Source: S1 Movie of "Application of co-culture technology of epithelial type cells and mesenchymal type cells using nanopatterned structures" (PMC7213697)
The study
The authors culture fibroblasts (mesenchymal type) and keratinocytes (epithelial type) on ordinary flat dishes or on dishes patterned with nanopores (200 nm diameter, 500 nm deep, 500 nm between centres), and compare how the cells behave on the two surfaces.

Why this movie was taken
It shows fibroblasts alone on the flat, unpatterned dish, the comparison condition for the nanopattern dish. Dishes were coated with 0.1% gelatin and cells seeded at 1 × 10^5 per 35 mm dish in DMEM with 10% serum. Single panel, unstained cells in transmitted light (phase-contrast-like appearance), no fluorescent marker, taken on a Lumascope 720 live microscope. The paper says cells were observed for 72 h after attachment; the frame interval, the exact span of this movie and the scale are not given, and the frames shown carry no clock or scale bar. The fibroblasts are probably mouse, but the species is not stated for this movie. The movie was identified by caption and file order; no label in the frames confirms the surface.

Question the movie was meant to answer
How do fibroblasts on a flat surface behave over time, in number, shape and movement?

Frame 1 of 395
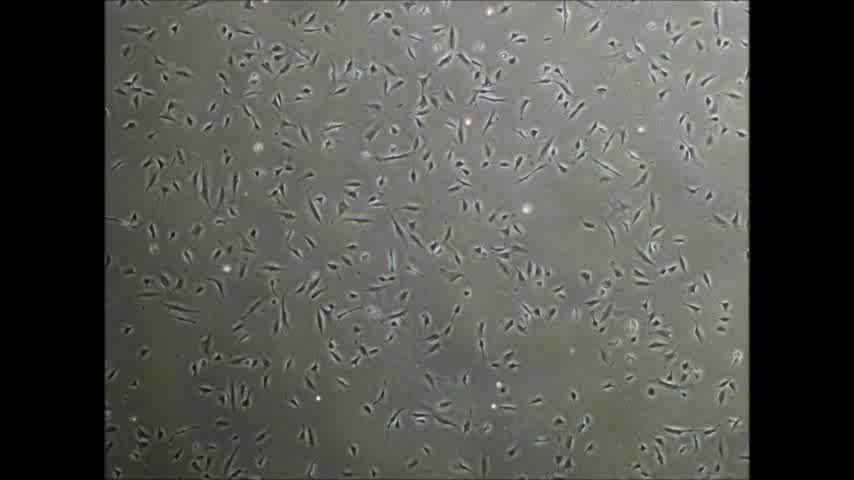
These fibroblasts are mesenchymal cells that work largely as individuals. In other work, integrins bind fibronectin and similar proteins, here probably serum proteins and the gelatin coat, and couple them to actin. Actin polymerisation pushes a leading lamella forward, while myosin II contracts the body and retracts the tail. Serum growth factors drive both this crawling and the cell cycle. A flat dish offers continuous adhesion area and no built-in direction, so the movie sets the baseline for number, shape and movement against which nanopores, which interrupt the adhesive surface, can be judged.

At the start the cells have already attached and polarised: most are spindles or small triangles drawn out into one to three processes, and a minority are still compact, either late spreaders or cells rounded for another reason. Several hundred cells lie sparsely, with bare substrate between them and only loose clusters where neighbours touch, so most have free space to migrate and divide with little contact inhibition. Their long axes point in many directions, as expected without a topographic cue or crowding. The few bright round bodies are probably unattached, dying or mitotic cells, which one frame cannot separate. Movement and proliferation also cannot yet be judged.

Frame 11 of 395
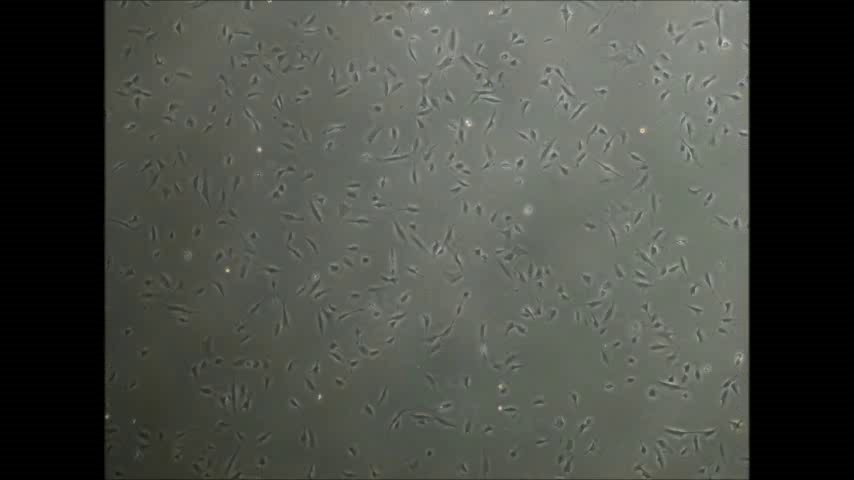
The fibroblasts are remodelling and crawling slowly: most can still be matched to their starting positions, having moved about a body length or less, while neighbours shift in different directions. That fits individual, uncoordinated migration, in which adhesions must form at the front and release at the rear before the body advances. One long, oblique spindle right of centre loses its thin middle and then its whole extended form, in two steps that coincide with video refreshes. Actomyosin-driven tail retraction is likely, but its speed cannot be read.

Some cells are passing through mitosis already. Several smooth, bright spheres present at the start hold their shape and place for most of the interval, as a metaphase cell would. By frame 11 one of them, above centre, has become a double body and another, at lower left of centre, has begun to elongate, as expected when a contractile ring starts to divide the cell. On the left, an attached spindle draws in its ends and becomes a pale round body on the same spot, consistent with adhesions being dismantled as the cortex stiffens. A spindle near the upper right edge also becomes compact and bright-edged, though that change alone does not separate rounding from detachment.

Not every round body behaves this way, and no daughters have spread yet. Cell density has not clearly changed, and lower contrast hides thin lamellae, so fading edges do not show retraction.

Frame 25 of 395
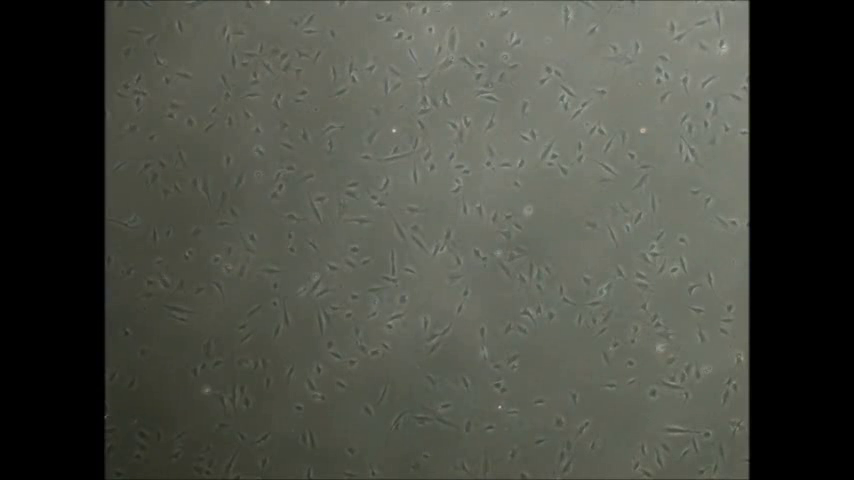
Several fibroblasts complete division here while their neighbours mainly reshape individual processes. The sphere at lower left of centre stretches, splits and leaves two small dark cells side by side. On the left, another becomes a slanted double body and then dulls. Below centre, a sphere beside a dark cell gives way to two small dark bodies. This order fits cleavage by an actomyosin ring followed by daughters rebuilding adhesions.

Other cells are only entering mitosis. Left of centre in the upper half, a dark attached cell swells, turns pale and becomes a small sphere. In the lower left, and in a cluster among the right-hand cells, spindles swell into bright bodies at the end without leaving their places. Rounding of attached cells explains these better than cells settling from the medium. In contrast, a pale body beside the bare area and a small sphere among the upper right cells persist without dividing, so a few round bodies may be loose or dead. A pale, rounded body on the right gives way to a compact, darker cell, plausibly by re-spreading.

Crawling is slow: one spindle toward the right edge shortens its long thin tail while its body barely moves, suggesting that rear adhesions release under actomyosin tension. Nearby, another extends a curved process toward a neighbour. These few divisions are too small an addition to show as a change in density.

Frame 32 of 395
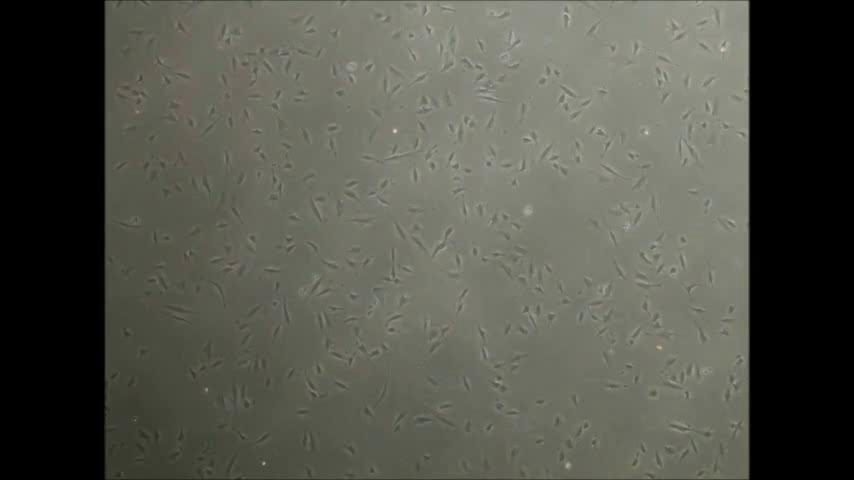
The fibroblasts keep probing and changing shape without a shared direction. Right of centre, one spindle progressively lengthens a thin process toward a neighbour, while most of its body stays in place. Actin-driven protrusion stabilised by new adhesions could do this, but so could a tail left stretched as the body creeps away, and these frames do not settle which end leads.

Farther down on the right, a crescent-shaped cell becomes three-pronged. It probably has competing protrusions before one front dominates; in other fibroblasts, such competition often precedes a turn. Its small displacement means no new direction is yet established.

Meanwhile further cells round up where they were attached. Near the lower edge right of centre, a spindle turns into a bright body within a few frames. Near the lower edge on the left, a small dark cell first swells, then becomes a sharp sphere. In the upper left half, a dark cell becomes a pale ring. Rounding in place, from a cell that was visibly spread just before, is what mitotic entry looks like. One isolated bright body among the upper right cells persists throughout without elongating or giving a daughter pair, so it is more likely a non-dividing or dead cell. Bare substrate remains plentiful, and density shows no clear rise over so short an interval.

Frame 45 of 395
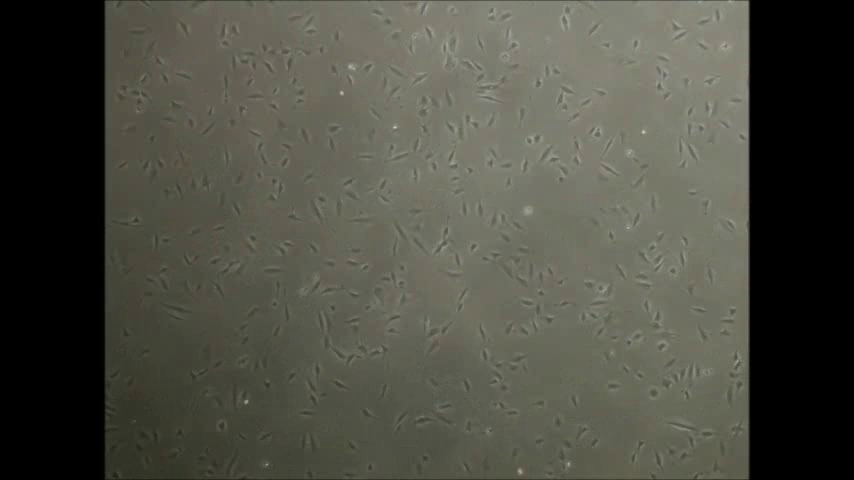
The fibroblasts are still turning over their extensions while their bodies mostly stay within about a body length of where they were. Several of the most drawn-out cells are now shorter. The long vertical process near the centre is much reduced, and a long curved spindle in the lower half has become a short one. Rear adhesions releasing under myosin II tension would explain this, as would collapse of unproductive protrusions. Much of the change appears in the last step across many cells at once, because the compressed video refreshes there, so it should not be read as a synchronised contraction.

Mitosis continues alongside. In the upper left half, a pale ringed cell compacts into a bright sphere, holds, and becomes a double body in the last step, as expected if it is cleaving. Below it, another dark cell swells and becomes a sphere. In the lower left, one sphere elongates and dims, while a cell beside nearby spindles has just rounded. Near the lower edge, a sphere turns lobed.

Among the lower right cells, a bright body that arose from a spindle gives way to a larger, ringed body with a dark centre. It is probably flattening again, but no daughter pair is resolved yet. These scattered divisions have not visibly raised density.

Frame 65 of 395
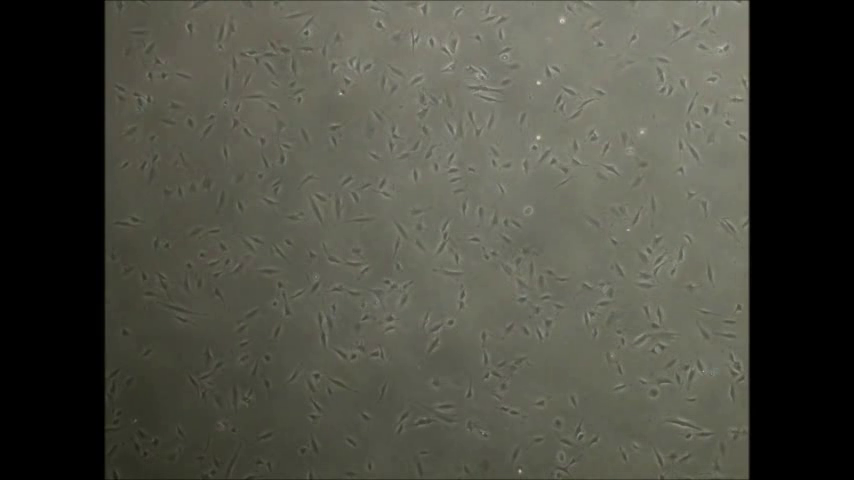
Several fibroblasts finish dividing in this interval, and cleavage can now be followed in individual cells. In the upper part of the field, left of centre, the double body dulls and gives way to small dark cells lying close together, as daughters do when they rebuild adhesions after mitotic rounding. The sphere just below it holds longer, then splits into two unequal-looking bodies and dims. Above centre, beside a long horizontal spindle, a small dark cell becomes a sphere, doubles and leaves dark cells at its site. In the lower left, two more spheres become double.

Others are entering mitosis. On the upper right, three separate dark cells each become a bright sphere on the spot where they were attached, so rounding explains them better than settling.

Right of centre in the upper half, one fibroblast becomes Y-shaped, probably with competing actin-driven protrusions. Farther down on the left, another draws out a long, curved process. Many neighbours move only slightly, so migration remains uncoordinated. Each division adds a cell, but the interval is too short for a clear rise in density.

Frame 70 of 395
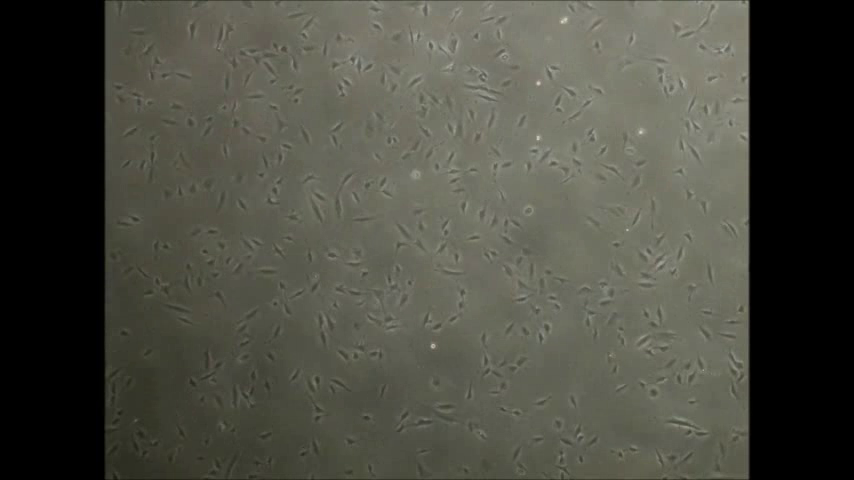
The fibroblasts keep renewing their protrusions, and two of them now round up where they were attached. Near the centre, a pale, ringed body replaces a small dark cell. Below it, a spindle becomes a broad bright body that is smaller and sharper one frame later. No spindle remains beside or beneath it, so the attached cell itself has rounded; a loose cell settling over it would have left the spindle in view. Mitotic entry is the likely cause in both, because adhesions loosen as the cortex stiffens, although neither has yet produced daughters. In the lower left, an earlier double body is now dull and loosely outlined, as expected of daughters starting to flatten.

On the upper right, one fibroblast draws out a long arched process toward its neighbour and another becomes a long curved spindle, probably through actin-driven extension. On the left, one of two parallel spindles loses much of its thin tail while its body barely moves, consistent with rear release under myosin II tension. Extension and retraction thus continue cell by cell, without shared direction or a clear rise in density.

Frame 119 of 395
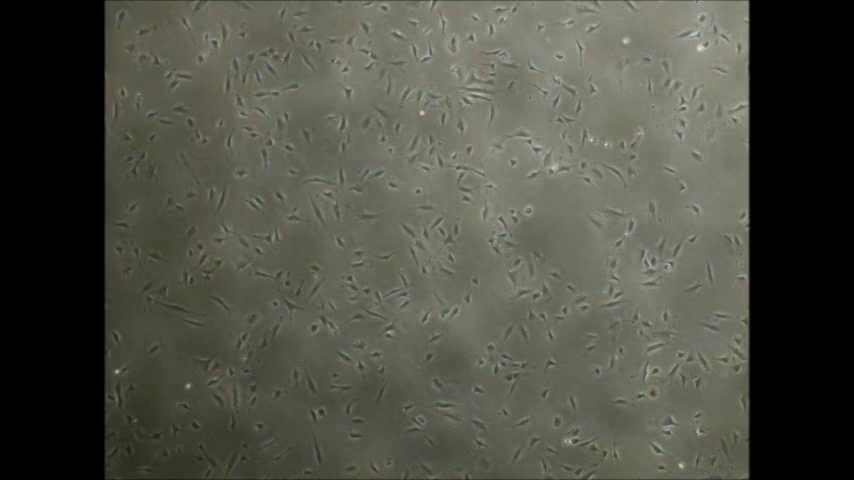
The fibroblasts are dividing while they crawl, and both cells that had rounded near the centre now complete the sequence. Each holds as a sphere, becomes two adjacent bodies at almost the same frame, about 14 frames after rounding, and leaves two dark cells that elongate beside each other. Their doubling falls close to a video refresh, so the coincidence means little. Elsewhere the same order repeats: near the top on the left, on the left just below mid-height, and right of centre in the lower half, where a sphere doubles, turns dull and irregular, then leaves two spread cells. Two bodies are clearly separate in each case, which fits cleavage by an actomyosin ring and rules out debris. Above the bare area, a cell rounds, sharpens, then dulls among spread neighbours, so its daughters are harder to follow.

A ringed body at the edge of the bare area stays unchanged throughout, far longer than any of these, so it is more likely a non-dividing or dead cell.

Above this area, one fibroblast stretches into a broad arch, probably through opposing actin-driven protrusions. Cells along the margin keep reshaping but leave most of the gap empty, fitting individual wandering rather than sheet-like advance. More than a dozen divisions should add only a few per cent to the several hundred cells, so the rise in density is too small to be obvious.

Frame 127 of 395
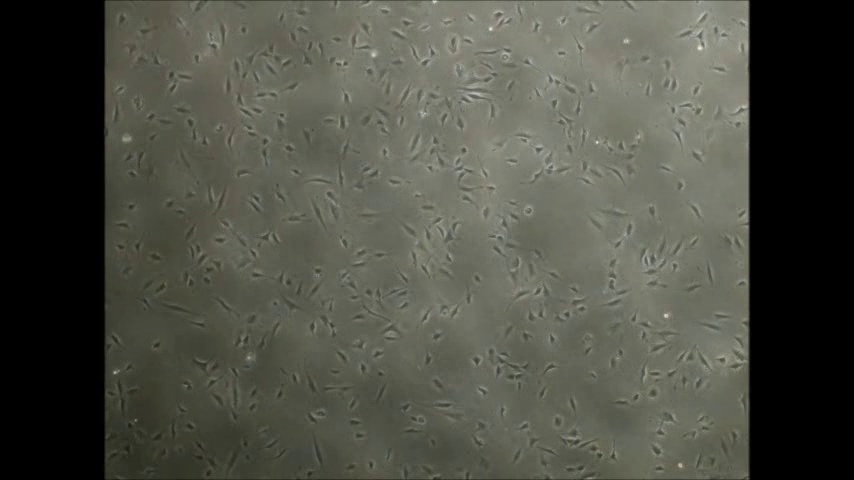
The fibroblasts continue to crawl singly, and cells at several stages of mitosis are visible at once. Above centre, a sphere that had held its shape becomes two separate bright bodies, then turns pale and irregular at the end. That is the appearance of cleavage followed by early flattening, not breakdown. In the lower left, another sphere doubles at the start, blurs and leaves small dark cells. Near the lower edge, toward the right, a double body fades and flattened cells occupy its site, and above the bare area the bright cluster dulls early and ends as spread cells. All fit daughters rebuilding integrin adhesions after mitosis.

Below the bare area, one fibroblast keeps its long thin tail through most of the interval, then ends shorter with its body slightly advanced, consistent with rear adhesions yielding to myosin II tension. The jump is partly a video refresh, so its speed is uncertain.

The ringed body beside the gap still does not change, and the gap stays largely empty. A few other cells have just rounded. Eight frames are too few for these divisions to change cell number noticeably.

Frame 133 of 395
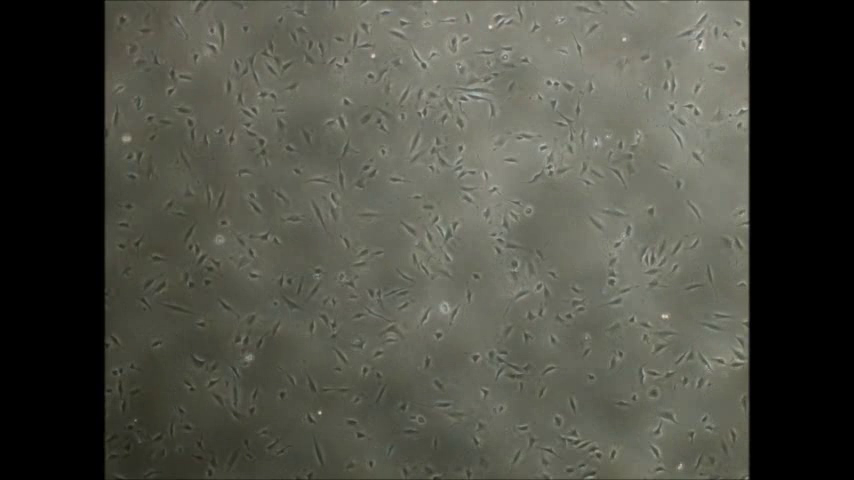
The fibroblasts keep rounding, dividing and re-flattening one at a time. Above centre, the pair left by the last cleavage loses its brightness and ends as two small dark cells, so the daughters are re-spreading. Near the left edge, another bright sphere is replaced by two small dark cells. On the right, a bright sphere becomes two equal, adjacent bodies in the last step, as expected at cleavage.

Three cells are at an earlier stage. Just below centre, a small dark cell swells and becomes a large, bright ring in the last step. On the left, a similar ringed body replaces a small dark cell. Both are probably losing adhesions and rounding for division, but neither has produced daughters. In the lower left half, a dark cell swells into a pale body and then contracts to a small sharp sphere. Swelling before compaction fits mitotic rounding better than shrinkage during death.

Upper right of centre, a cell loses its long thin process, consistent with myosin II-driven retraction. The gap and its ringed body barely change, so migration still shows no shared direction.

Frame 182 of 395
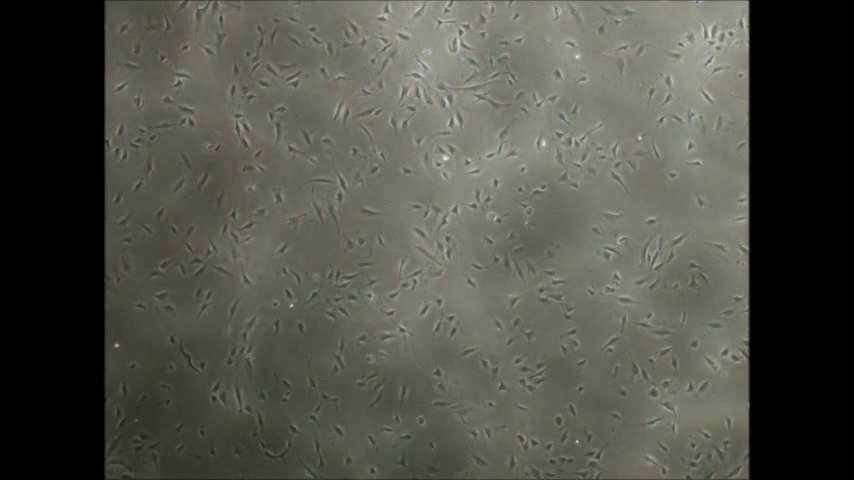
The fibroblasts are dividing asynchronously, and all of the candidates from the last interval now run through the rest of the sequence. On the right, the double body dulls into two dark cells side by side. Just below centre, the ringed cell brightens, becomes a double body and leaves spread cells. On the left, the other ringed cell compacts, doubles and gives way to flattened cells. In the lower left half, the small sphere becomes two separate bodies, and below it a long spindle rounds, doubles and leaves two cells. The order is the one expected of mitotic rounding, cleavage and re-spreading, and none of these cells ends by breaking up.

Above centre, the broadly arched fibroblasts broaden and end branched, probably as new actin-driven protrusions form along their length. Short spindles gather beside the lower left margin of the bare area, and a few cells now reach its upper edge, but most of the gap stays open. The long-unchanged ringed body there is still present at the end, now touched by neighbours and with a small bright body beside it. That supports a non-dividing cell.

Cells look more crowded in the upper right corner, through division, immigration or both. Over the whole field the number of cell bodies is only slightly higher than early on, as scattered division should give.

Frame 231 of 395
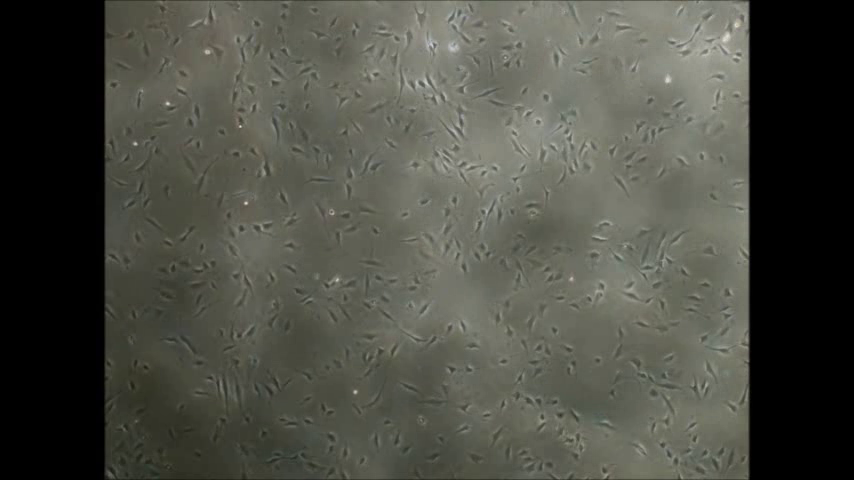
The fibroblasts keep crawling and dividing out of step, and the lower left gives a particularly readable division. A pale, broad body there sharpens, becomes two adjacent spheres, then two small dark cells that draw apart and lie beside slender parallel spindles. That is rounding, cleavage and re-spreading in order. On the left above it, a ringed cell likewise doubles and leaves a close pair. Above centre, a bright body gives way to closely packed flattened cells, while left of centre a ringed body appears late where a spindle lay, probably at mitotic entry.

Above and left of centre, one fibroblast progressively draws out a long vertical process, probably by actin-driven extension or by a stretched tail. The long U-shaped cell near the lower left is lost early, consistent with myosin II-driven retraction.

Small groups of spindles now lie side by side, plausibly because colliding neighbours align, or because daughters stay close, but groups differ in direction. The upper right crowd looks looser, which weakens it as evidence of local growth. Across the field, counted cell bodies have risen by roughly a tenth since the first part of the movie, close to the limit of what uneven contrast allows.

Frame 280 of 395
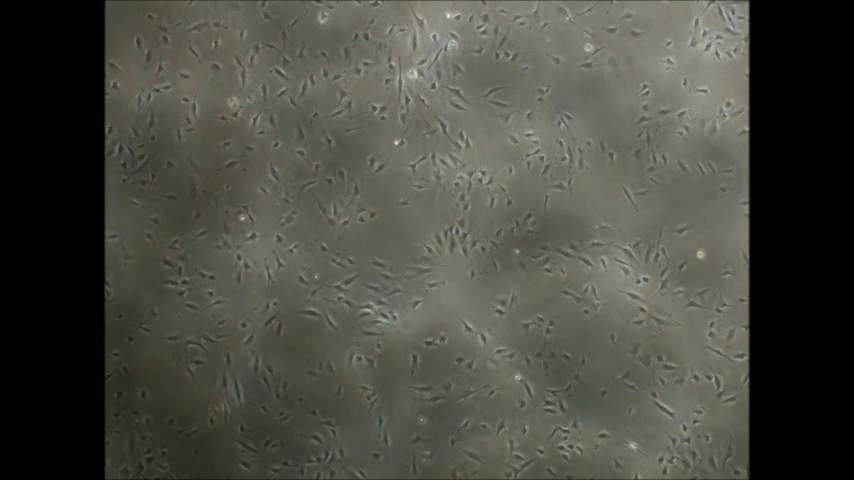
The fibroblasts are dividing steadily, and many pass through mitosis one after another. In the upper left quadrant, a pale ringed cell brightens, compacts to a sharp sphere, broadens into a double body, then dulls, ending among small flattened cells. Farther left, a sharp bright body becomes double and is quickly replaced by a small cluster of dark cells. Just above centre and toward the lower right, other spheres become two clearly separate bodies before re-spreading. These orders fit cortical rounding, actomyosin cleavage and daughters rebuilding adhesions; the ingressing furrow itself is too small to see, but its product, a doublet, is. The ringed body left of centre that seemed to be entering mitosis also doubles and gives way to flattened cells. New rounded cells appear in the upper half by the end.

Just below centre, one long spindle shortens early, probably by tail retraction. Short spindles now fan around the upper and left margins of a nearby bare patch, perhaps aligned by neighbour contact, but they do not close it. Divisions are scattered across the field, and the number of counted cell bodies continues to edge upward.

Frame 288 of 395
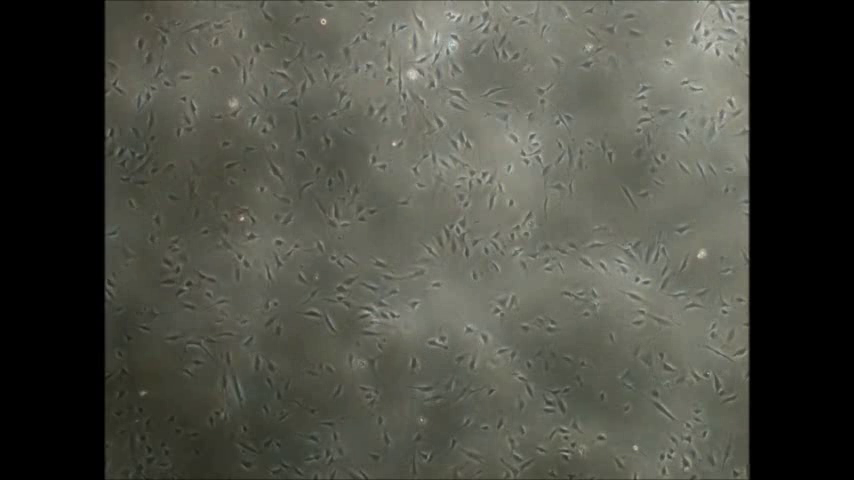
The fibroblasts keep dividing out of step, with different cells apparently at different stages of mitosis. Near the right edge, a smooth, ringed sphere stays put for most of the interval, then becomes broader and irregular, almost double, in the last step. Cleavage after a metaphase hold would fit, but so would blebbing during death, and the video refreshes at that step. Near the top left, a pale, irregular body gives way to a small, sharp sphere, plausibly by cortical rounding. The ringed cell left of centre ends among small flattened cells, as expected for re-spreading. Among the spindles at right, two small dark cells lying side by side become less rounded, perhaps young daughters rebuilding adhesions.

Migration is slight by comparison: the isolated long spindle on the upper right barely moves, and its neighbours mostly adjust their processes. The bare patch below centre stays open, and density shows no clear change.

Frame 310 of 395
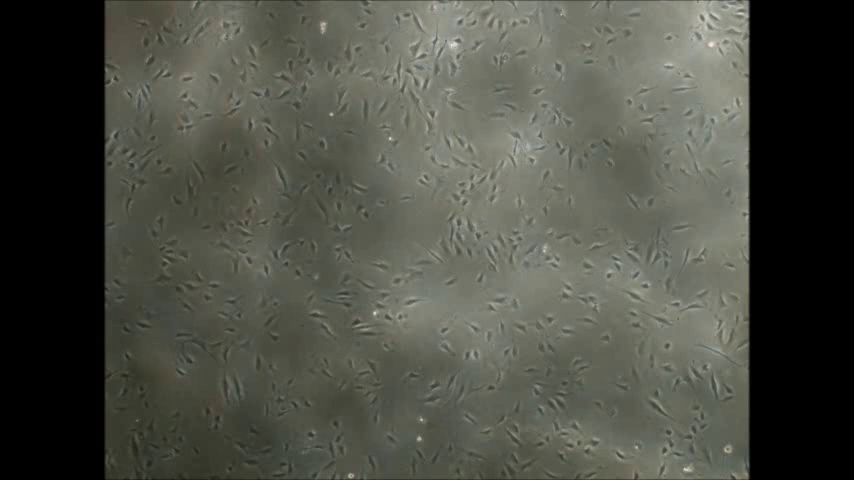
The fibroblasts are showing mitosis in a readable order. The small sphere near the top left, previously read as rounding, stays sharp and then elongates into a double body by the end, as expected if a contractile actomyosin ring is splitting it. In the lower left, beside two parallel spindles that hardly move, a cell-sized bright body appears, persists, becomes two small adjacent bodies, then disappears among flattened cells. That fits rounding, cleavage and re-spreading of daughters.

The broad, irregular body near the right edge dulls and is replaced by flattened cells, which favours division over death. The large pale cells in the upper left and above centre each turn irregular and give way to small dark cells among spread neighbours, so they too have probably divided. New bright bodies appear elsewhere, so division remains unsynchronised.

Slower crawling continues: some spindles below centre disperse and a few cells enter the bare patch, without a coordinated front. The field now holds roughly a tenth to a quarter more cell bodies than in its early part, depending on how faint a cell is counted, as steady division should produce.

